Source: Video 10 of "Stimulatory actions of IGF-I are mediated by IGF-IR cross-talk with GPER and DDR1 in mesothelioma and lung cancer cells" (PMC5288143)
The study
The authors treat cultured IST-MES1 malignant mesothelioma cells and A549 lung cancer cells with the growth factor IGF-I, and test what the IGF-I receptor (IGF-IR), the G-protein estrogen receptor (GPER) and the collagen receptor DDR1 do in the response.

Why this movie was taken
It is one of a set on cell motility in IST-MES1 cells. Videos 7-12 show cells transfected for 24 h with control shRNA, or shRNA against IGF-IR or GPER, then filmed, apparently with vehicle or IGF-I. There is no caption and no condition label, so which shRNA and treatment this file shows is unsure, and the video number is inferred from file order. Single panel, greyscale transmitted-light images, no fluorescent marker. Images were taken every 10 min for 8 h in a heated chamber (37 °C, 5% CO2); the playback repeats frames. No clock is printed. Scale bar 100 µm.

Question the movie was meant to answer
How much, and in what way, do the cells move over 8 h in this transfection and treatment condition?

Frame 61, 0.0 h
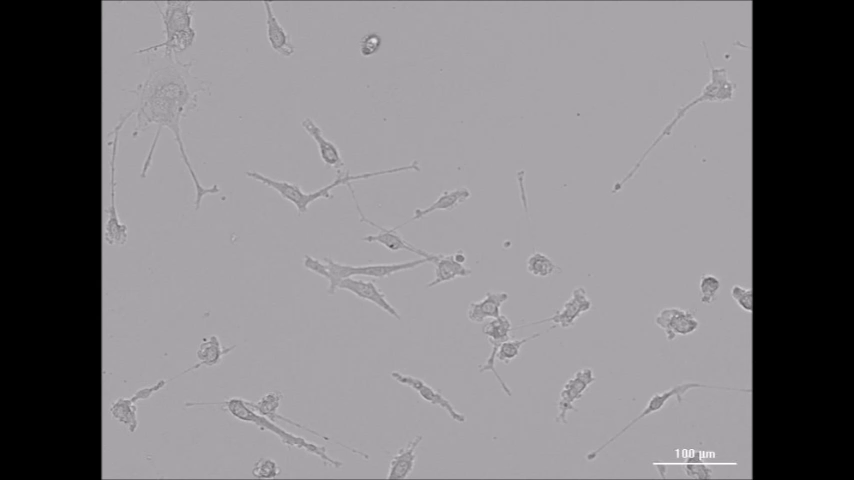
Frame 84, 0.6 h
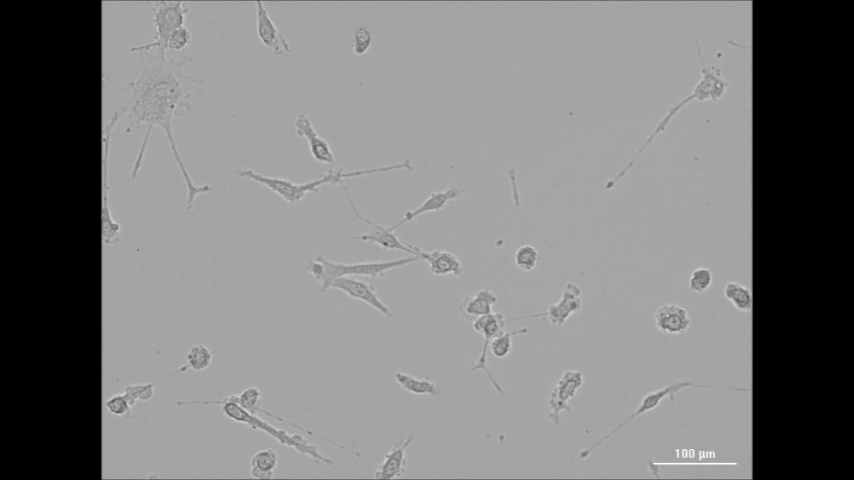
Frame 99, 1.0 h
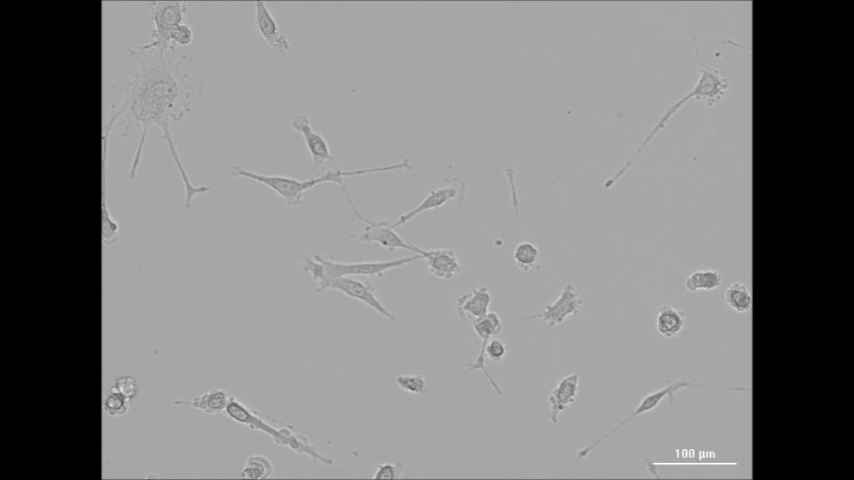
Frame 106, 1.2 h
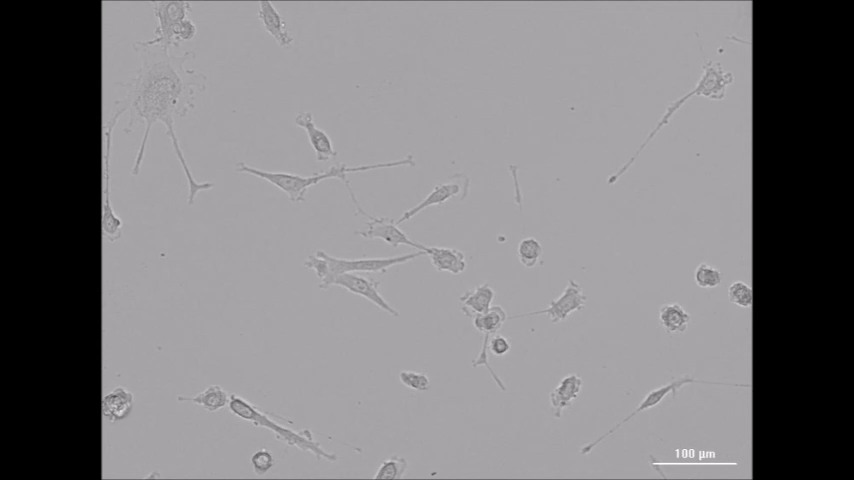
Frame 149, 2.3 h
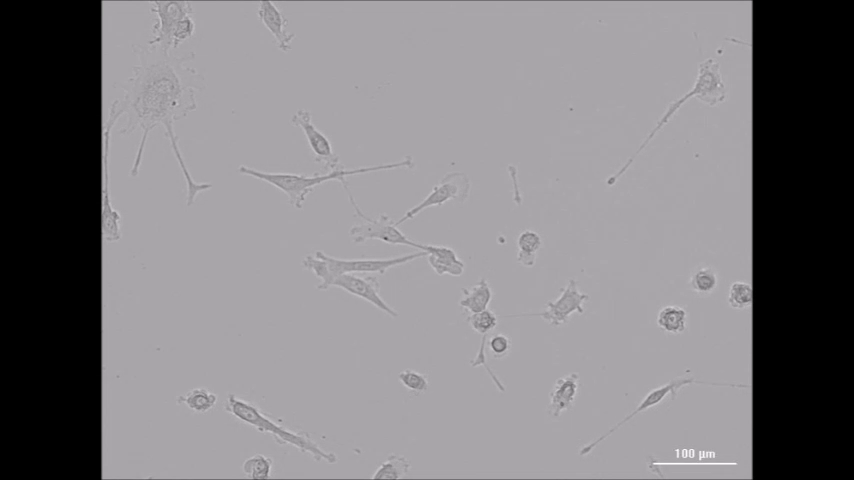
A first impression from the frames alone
A cell slides past its neighbour along its own pre-laid process to the distal anchor. Seen: the body moves roughly 80-90 µm, passes the neighbour's head, and consumes its forward process as it approaches the process tip. It then rounds and stays almost in place. Most travel occurs in the first 2.3 h, fast at first and then gradual, without a broad leading lamella. Inference: the body is translocated by contraction against a distant anchor, resembling somal translocation, and stops when the process is used up. Movement would then be set by stored process length and not by continuing protrusion, so it could persist without IGF-IR-driven lamellipodia. This would also inflate a motility average with a single non-crawling event.

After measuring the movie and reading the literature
Cell reels itself along its thread, then stops
One small mesothelioma cell, in a culture treated to remove the IGF-I receptor, moves about 80 micrometres along a thin thread whose far end stays fixed, passes a neighbour, and stops when the thread is used up.

What could not be tested comes first. There is no inhibitor, no marker of contraction or knock-down, and no IGF-I/control-shRNA film: s008 is pixel-identical to s007, both labelled vehicle/shRNA. Mechanism and any link to the IGF-I receptor therefore remain inference.

The film's title card reads 'IGF-I/ShIGF-IR'. One small cell at lower left does what the first reader described; it is the only clear case among about 12 process-bearing cells followed by eye. It starts behind the head of a spindle-shaped neighbour, with a thin process ahead and a beaded fibre behind. After jitter correction the forward tip stays at x=177-180 while the body moves from 260 to 201 by frame 149 and ends near 194, about 80 µm in all. It stops one body radius from the tip and stays there. Neither refuting outcome occurred.

The pace differs from the report: slow beside the neighbour, a 22 µm step on clearing its head, then slower as the process shortens. The process is clearly the small cell's own from frame 94.

The rear fibre gives an extra test. Its far end also stays fixed, and beads on it move forward with the body; the one that can be followed to the end stops when the body stops. The far anchor thus did not let go, which favours pulling from the front over simple recoil. Pressure driving the blebby body along its process remains open.

Other cells speak against a general rule. Most long processes are kept without travel, and one cell draws in both processes and rounds in place. In s011 (vehicle/shGPER) one cell moves about 72 µm to a fixed junction, but after losing its rear process; another there loses its process and rounds instead. No clear case appears in s007, s009 or s012. So stored process length does not by itself set travel.

The film is edited: about 30 distinct images fill 42 slots, with one stretch replayed, so speeds are unsafe.

The paper does not describe this: words for shape or protrusion do not occur in its text, and Figure 9 plots Boyden-chamber counts, not film tracks. The nearest known result is PMC7407199, fibroblasts lacking the WAVE complex with a thin tip-anchored protrusion and the rear pulled up; neurons do likewise. What remains is a clean single example in a mesothelioma cell, of a known kind.

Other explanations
1. Rear release and elastic recoil (10%). For: blebby rounding cell; the s011 cell moves fastest as its rear process collapses (f108->125). Against: here the far rear tip is fixed and fibre beads move towards the body. A release before the first image, or nearer the body, is not excluded.
2. Bleb- or pressure-driven flow of the body into a passive tube (25-30%). For: blebs on body and process at f94-102. Against: nothing decisive; may act together with contraction.
3. Pushing by, or traction on, the spindle neighbour (10%). For: largest step on clearing its head; the head shifts about 12-16 µm the other way. Against: about 37 µm of travel follows, from x=230 to 200.
4. The process belonged to the neighbour (5%). Against: bridge at f80-87, clear continuity from f94.
5. Drift or splice artefact (under 2%). Jitter removed; replay alters timing, not the f61-149 order. The 22 µm step may span dropped images, so peak speed is unsafe.
Rivals 1-3 can combine, so figures need not sum to one.

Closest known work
PMC7407199 (opened), nearest: Nckap1-knockout fibroblasts lacking lamellipodia on 2D collagen make a long thin protrusion that adheres strongly at its tip, and the rear is pulled forward. Same: thin process, anchored tip, no lamella, body pulled up. Differs: WAVE complex removed, fibroblasts, molecular data, protrusion formed on film; here one mesothelioma cell uses up a process already present, then stops.
PMC11790904 (opened): neuronal somal translocation after leading-process extension, through membrane tension, Ca2+ and actomyosin at the rear. Same: process first, body second. Differs: neurons, repeated cycles, force from the rear.
PMC7490296 (abstract only): review of forces in neuronal migration.
PMC9982589 (abstract only): migration on suspended fibres; external fibre, not own process.
PMC10165398 (abstract only): partial adhesion loss causes actomyosin rounding with retraction fibres; fits the blebby state.
Left as new: only the cell type, and the forward drag of beads on a still-anchored rear fibre in one cell.

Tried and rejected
Drift as cause: rejected. Whole-frame registration gave dx=0 because of the black side bars, and the small box on the isolated process locked on poorly; the spindle-cell box was used. That box holds living cells, so residual error of 1-3 px remains. Tip values after f242 (one reads 185) are unreliable because the body covers the tip; bead 1 is lost from f149 (contrast near 0).
f185-271 as later time: rejected, mostly replay.
Second case in the main film, central rounded cell: it moves about 31 µm (y 259->234) towards an isolated process that stays in place (top at y 166-171) but is not consumed; a link is barely visible, only late. Suggestive, not counted. Lower-left cell joins its partner between f87 and f94: one step, unresolved, not counted.
Against the reading: cell rounding in place after drawing in both processes, and most processes kept without travel; s011 second cell loses its process. s007 cells move with visible lamellae, one at upper left travelling clearly while keeping a trailing process. s009 and s012 bodies stay nearly in place. The count of about 12 is by eye, not blinded.
Seven literature searches: no mesothelioma example found.

